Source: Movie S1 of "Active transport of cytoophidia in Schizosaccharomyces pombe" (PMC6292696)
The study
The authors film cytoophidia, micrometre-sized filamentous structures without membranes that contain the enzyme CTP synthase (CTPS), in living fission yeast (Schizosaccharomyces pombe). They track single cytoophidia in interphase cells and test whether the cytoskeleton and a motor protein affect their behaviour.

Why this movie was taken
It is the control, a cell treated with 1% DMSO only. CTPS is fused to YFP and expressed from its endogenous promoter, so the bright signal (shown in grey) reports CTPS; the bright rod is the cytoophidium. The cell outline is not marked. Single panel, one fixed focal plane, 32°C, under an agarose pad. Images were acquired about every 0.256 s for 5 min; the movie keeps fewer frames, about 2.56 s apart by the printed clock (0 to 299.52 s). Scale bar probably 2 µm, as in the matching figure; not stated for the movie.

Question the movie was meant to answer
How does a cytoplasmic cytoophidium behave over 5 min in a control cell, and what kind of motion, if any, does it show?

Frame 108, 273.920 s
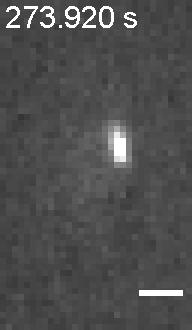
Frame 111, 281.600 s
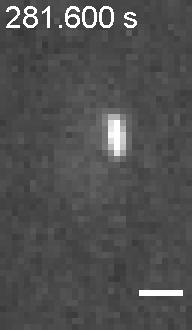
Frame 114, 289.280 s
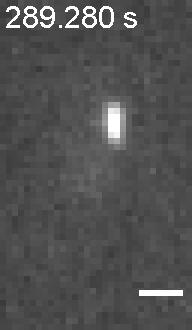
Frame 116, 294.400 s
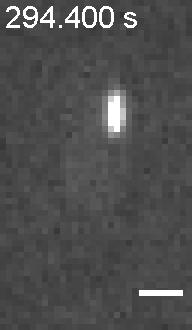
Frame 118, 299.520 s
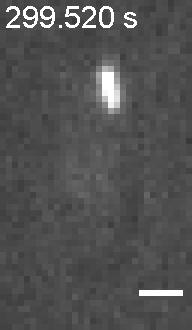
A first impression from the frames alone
The final tip-directed run speeds up as the rod approaches the tip. Seen: after about 271 s the rod shows no visible reversal, and its average lengthwise speed rises: about 0.06-0.07 µm/s up to 289 s, about 0.1 µm/s to 294 s, then about 0.2 µm/s to 299.5 s, with 0.3 µm/s in the last step (if the bar is 2 µm). The rod stays intact and the haze stays behind. Established: in fission yeast, actin cables are oriented so that myosin V (Myo52) walks toward the tips. Inference: jostling alone should not give ordered speeding-up. More motors engaging along a long rod, denser or better aligned cables near the tip, or falling drag as the rod leaves a tight space beside the nucleus could each do so. A speed that depends on distance from the tip would be a testable property of a large membraneless cargo. The movie ends during the run, and much of the rise comes from one interval, so chance remains possible.

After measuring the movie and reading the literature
Rod's last run ends in one burst
An enzyme rod in a yeast cell travels about 3 µm toward the cell tip in the last half minute, but the apparent speeding-up rests on one fast jump in the last 2.5 seconds, and the original paper already plots this run.

In fission yeast, rods of the enzyme CTP synthase are carried along actin cables, and the source paper shows that this needs the motor Myo52. The first reader saw the rod in the control movie head for the near cell tip in the last half minute, apparently faster and faster. Is that a property of the transport, or one jump? The decisive tests, full-rate tracking and many cells, cannot be run here. What follows is one run in one cell.

The run is real. 11 of 11 steps go tip-ward and cover 3.0 µm, a distance reached in 0 of 5,000 shuffles and under 1% of block resamples. The mid-cell haze stays put and both rod ends shift in the last step, so drift or thresholding does not explain it. The reader's speeds are about right: 0.08, 0.09, then 0.22 µm/s.

Ordered speeding-up is not supported. The steps show no significant rank trend, and dropping the last one flattens the slope. The paper's full-rate plot of this run shows a back-step, a slow stretch and a stall before a steep end. Of five separate runs of at least 1 µm in the control and microtubule-depleted movies, only this one speeds up.

Some measurements go against me. The last step is the largest of 234 in those two movies, 1.4 times the next, and one looser null finds the slope unusual (p 0.016). The rod truly was fast at the end.

Location does not clearly explain it. Step size is unrelated to distance from the nearest tip in either movie (rho -0.02 and 0.12). Tip-ward steps are larger in the nearest quarter only when the final run is counted. The closest zone was entered once, so a tip effect remains possible. Release from beside the nucleus fits poorly, because speed stayed near 0.08 µm/s as the rod left the haze. A rule that runs start slow and end fast depended on the smoothing.

The paper already marks this run as a directed phase with a straight line in Fig 1D; the curve steepens below it, unmentioned. The final speed lies within its 0.05-0.5 µm/s range. The nearest position effect I opened is drift of the nucleus toward the growing tip, about 12 nm/min and without myosin V.

My conclusion: an ordinary run that ended, with the recording, in its fastest burst. The burst is seen; its cause, and Myo52's part in this run, are inferred.

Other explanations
1. Speed depends on nearness to the tip. About 10%. For: the fastest step is the one ending nearest the tip; with the final run included, tip-ward steps in the nearest quarter average 0.217 µm against 0.114-0.140 (n = 10); cable density is thought highest near a growing tip. Against: |step| and distance to the nearest tip are unrelated: control rho -0.02, p 0.85 (n = 117); without the final run 0.06, p 0.54; MBC 0.12, p 0.20. Without the final run the nearest-quarter tip-ward mean is 0.075 µm (n = 6). Limit: distances use the outlines drawn in Figs 1A and 2A, and the closest zone is entered once, in the last step.

2. Release from a tight space beside the nucleus. About 8%. For: haze beside the rod at the start, behind it at the end. Against: speed stays near 0.08 µm/s through frame 116 and jumps only later. The haze is not proven to be the nucleus.

3. Gradual engagement of more motors during a run. About 5%. For: at one smoothing setting 5 of 5 runs of at least 0.9 µm were faster in the second half. Against: other settings give 3 of 5 and 4 of 5, and 4 of 7 to 8 of 13 for shorter runs; fixed windows give 1 of 5.

4. Artefact (drift, focus, tilt, splice). About 2%. Both rod ends shift, the clock is regular, the haze stays, and the paper's track shows the same run.

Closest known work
Nearest: PMC6292696 (source; text passages, Figs 1-4, supplement text opened): same cell and run, scored as a directed phase with one average speed. Left as new: only the untested question whether speed within a run depends on position or time.

PMC8015250 (passages opened): actin-cable-dependent movement of the fission yeast nucleus toward the growing tip, strongest near it. Same: tip-directed movement of a large body that depends on position. Differs: about 12 nm/min, independent of myosin V, cargo is the nucleus.

PMC3386988 (passages opened): exocyst dots carried tip-ward by Myo52 at about 1.2 µm/s; small membrane cargo, no position dependence in the passages read.

PMC4885114 (passages opened): cytoophidium motility data in budding yeast at stationary phase; the source paper calls those not actively transported.

PMC12937800 and PMC10662051 (not opened, abstracts only): pauses, runs and reversals as usual behaviour of cargo on microtubule motors.

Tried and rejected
- Trend of speed within the run: depends on the last step.
- Step size against distance to the nearest tip: no relation in control or MBC.
- A rule that runs start slow and end fast: 5 of 5 at one smoothing setting, not robust at others.
- Drift, threshold and rod-shape artefacts: rejected as causes.
- An isolated 0.38 µm jump in the myo52-deleted movie (frames 47-48): the paper's Fig 3F plots the same excursion near 120 s, and the text attributes rare directed movements without Myo52 to actin fluctuations. It shows only that a step of about 0.4 µm need not mean Myo52; it is half the final step.

